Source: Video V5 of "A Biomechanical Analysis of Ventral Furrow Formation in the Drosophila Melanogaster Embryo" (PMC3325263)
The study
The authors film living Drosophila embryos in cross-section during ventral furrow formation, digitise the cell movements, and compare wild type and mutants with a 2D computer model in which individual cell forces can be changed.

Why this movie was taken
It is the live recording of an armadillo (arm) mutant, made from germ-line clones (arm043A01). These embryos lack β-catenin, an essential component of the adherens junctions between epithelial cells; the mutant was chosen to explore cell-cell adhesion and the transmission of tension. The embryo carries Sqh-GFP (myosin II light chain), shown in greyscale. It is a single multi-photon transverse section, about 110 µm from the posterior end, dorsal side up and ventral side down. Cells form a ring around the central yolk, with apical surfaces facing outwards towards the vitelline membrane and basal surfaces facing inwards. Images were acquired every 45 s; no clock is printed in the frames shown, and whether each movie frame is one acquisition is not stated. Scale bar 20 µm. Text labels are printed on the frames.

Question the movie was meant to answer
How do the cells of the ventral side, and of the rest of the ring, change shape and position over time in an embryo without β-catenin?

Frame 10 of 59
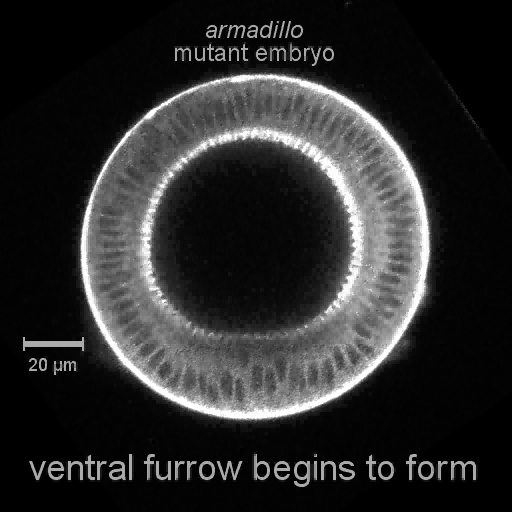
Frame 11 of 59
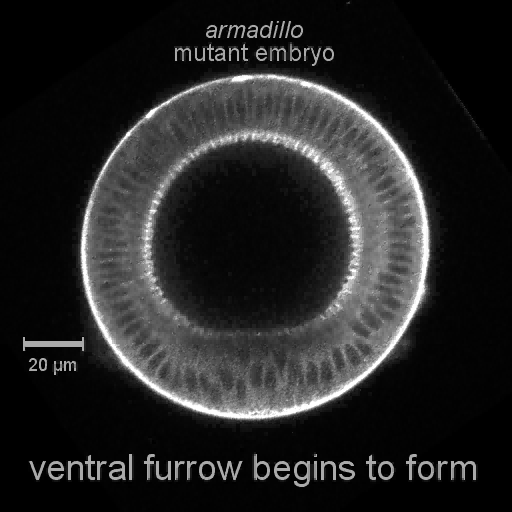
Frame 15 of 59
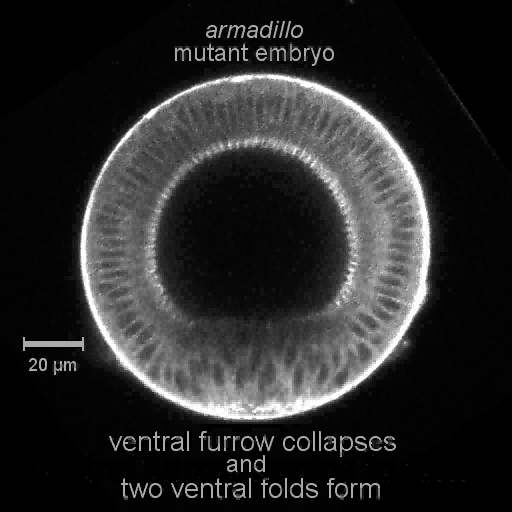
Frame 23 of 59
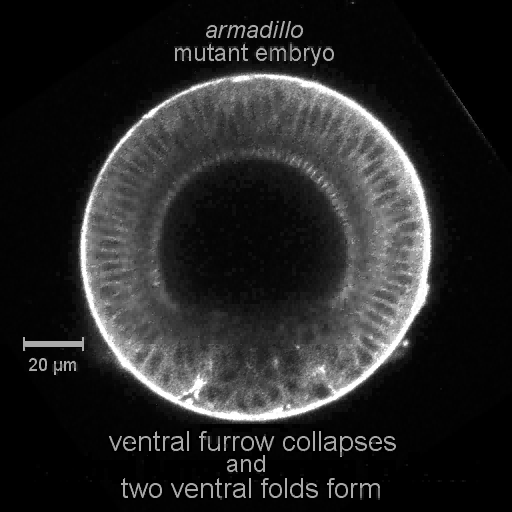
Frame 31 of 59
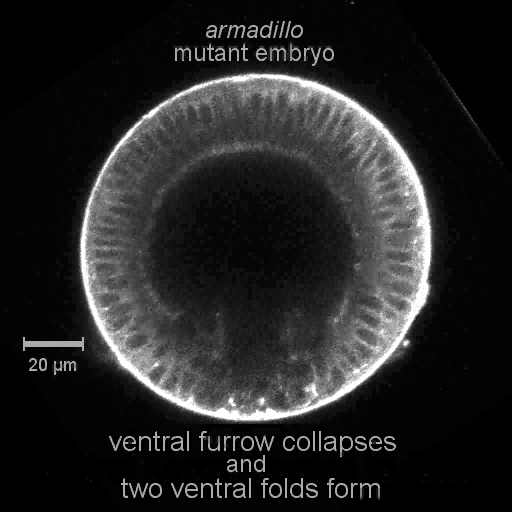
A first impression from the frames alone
One contractile zone becomes two separate inward-moving groups. Seen: the apical Sqh-GFP row (frames 14-17) opens at the midline by frames 19-20. It becomes two clusters about 40 µm apart, which lengthen into streaks, lose their bright surface connection (frames 24-27) and draw together to about 22-24 µm. The movie's own label says the furrow collapses and two folds form, so the collapse is expected here. The repeatable position is less expected: both clusters settle at similar distances from the midline, as if at the mesoderm edges, whereas random tearing need not be mirror-symmetric. Established: weakened junctions let apical myosin networks tear apart. Inference: the break may be set by where tension peaks, or by stronger anchorage at the mesoderm-ectoderm border.

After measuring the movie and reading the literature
A collapsing fly furrow divides into two folds
In the one filmed fly embryo without β-catenin, the band of motor protein that should make a single furrow opens in the middle and becomes two roughly mirror-image clusters that move apart and then sink inwards.

First, what cannot be tested: there is one living arm embryo, one section, no membrane or mesoderm marker, and 45 s steps. Tear, tension and anchorage therefore remain untested.

In a normal fly embryo a strip of ventral cells narrows at its outer face and folds in as one furrow; wild type and bnt movies show one central line of myosin, and cta/t48 no paired clusters. In the arm embryo (1 of 1) the strip lights up with apical myosin, begins to indent, then opens at the midline. The unrolled ring shows a wishbone in time: the band divides from frames 14-16, earlier than the first reader said, and its arms reach -24 and +30 µm by frame 23. They lengthen, leave the surface by frames 25-28 and lie 22-23 µm apart at 28 µm depth, mostly as two radial paths in a circle would. The pair is not clean: a third strand stands at +8 to +10 µm.

Midline excess falls from 4.4 to about zero between frames 13 and 19. Total excess climbs until frame 16, which favours division over a general switch-off, but then falls to nothing by frame 23, partly as clusters sink below the measured depth. Continued pulling by the two halves is therefore not shown. Tissue at ±35 µm moves out only 2-4 µm while clusters move 14-17, so the strip between shortens, as flanking cells do elsewhere when tension is lost. Right-side tracking was poor in places.

Are the folds at the mesoderm edge? The only proxy, loss of basal myosin, has half-width 29-32 µm in frames 2-4 and 42-43 µm in frames 6-9, against 27 µm for the clusters. It cannot decide. Symmetry holds to a few micrometres in one embryo, and the paper's own model makes two symmetric notches without special anchorage.

The source labels the two folds, describes collapse and buckling, and prints panels that look like frames 21 and 23, with both clusters visible. Figures S1 and S2 were known from legends only. Left as new are measurements: midline loss about a minute before the stated junction failure, and flanking myosin still visible after the model sets apical force to zero. Martin 2010, the likeliest precedent, could not be opened. This is a reported event, better measured, with its cause undecided.

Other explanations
(1) Local myosin loss or relaxation at the midline first, passive spreading afterwards: about 20%. For: midline excess halves within a frame of the jump in separation; total myosin excess falls from f16. Against: total still rises f13-16. Order not resolved, and this is the first reader's own refuting outcome. (2) Side buckling after apical constriction stops, as in model V6: about 20% as the whole story. For: V6 gives two symmetric notches with no later apical force, and total apical excess declines as the folds form. Against: bright clusters are still present at f18-24, after the model's shut-off near f17. (3) Cells crossing the imaging plane, or rim glare: about 5%; lateral rows are continuous in kymographs and both sides change together. Chance symmetry in one embryo cannot be excluded under any of these.

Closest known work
Nearest opened: PMC3325263 (source), same embryo; collapse, two folds and the two clusters are labelled or pictured. Left as new: only the timing, positions and myosin measurements, from one embryo. PMC2835944 (Martin 2010): tried, not in the open collection; from memory a lead only, that apical myosin networks separate in arm-depleted ventral cells en face. PMC8896829 (opened, passages): Rho1 inhibition makes the early furrow relax and flanking cells shrink; myosin is lost everywhere, no paired folds in passages read. PMC9187723 (opened, passages): laser cutting makes the ventral network recoil and repeated cutting keeps cells at the surface; no paired folds in passages read. PMC5693868 (opened, passages): furrow unfolds in Brd mutants; different cause. PMC11321041 (opened, passages): junction level decides which cells fold. PMC9081377 (opened, passages): nothing on arm found. PMC3774731, PMC4445457, PMC5440693: search results, not opened.

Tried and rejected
Rejected: 'drawing together to 22-24 µm' as a movement of its own (mostly radial geometry); symmetry to 1 µm (depends on choosing f6-9 of the basal proxy); placing the clusters firmly inside the mesoderm border (the same proxy gives 29-32 µm in f2-4); continued strengthening of both clusters (only the left peak rises to f22, total falls from f16). Peak finding after f26 jumps to ectoderm and was dropped. Shallow 2.5-6 µm profiles are dominated by rim glare. Basal edges after about f10 are unreliable. cta/t48 movie checked for similar clusters: none before later, irregular surface gaps. Seven searches gave no title or abstract on paired myosin halves in arm cross-sections, apart from the source.

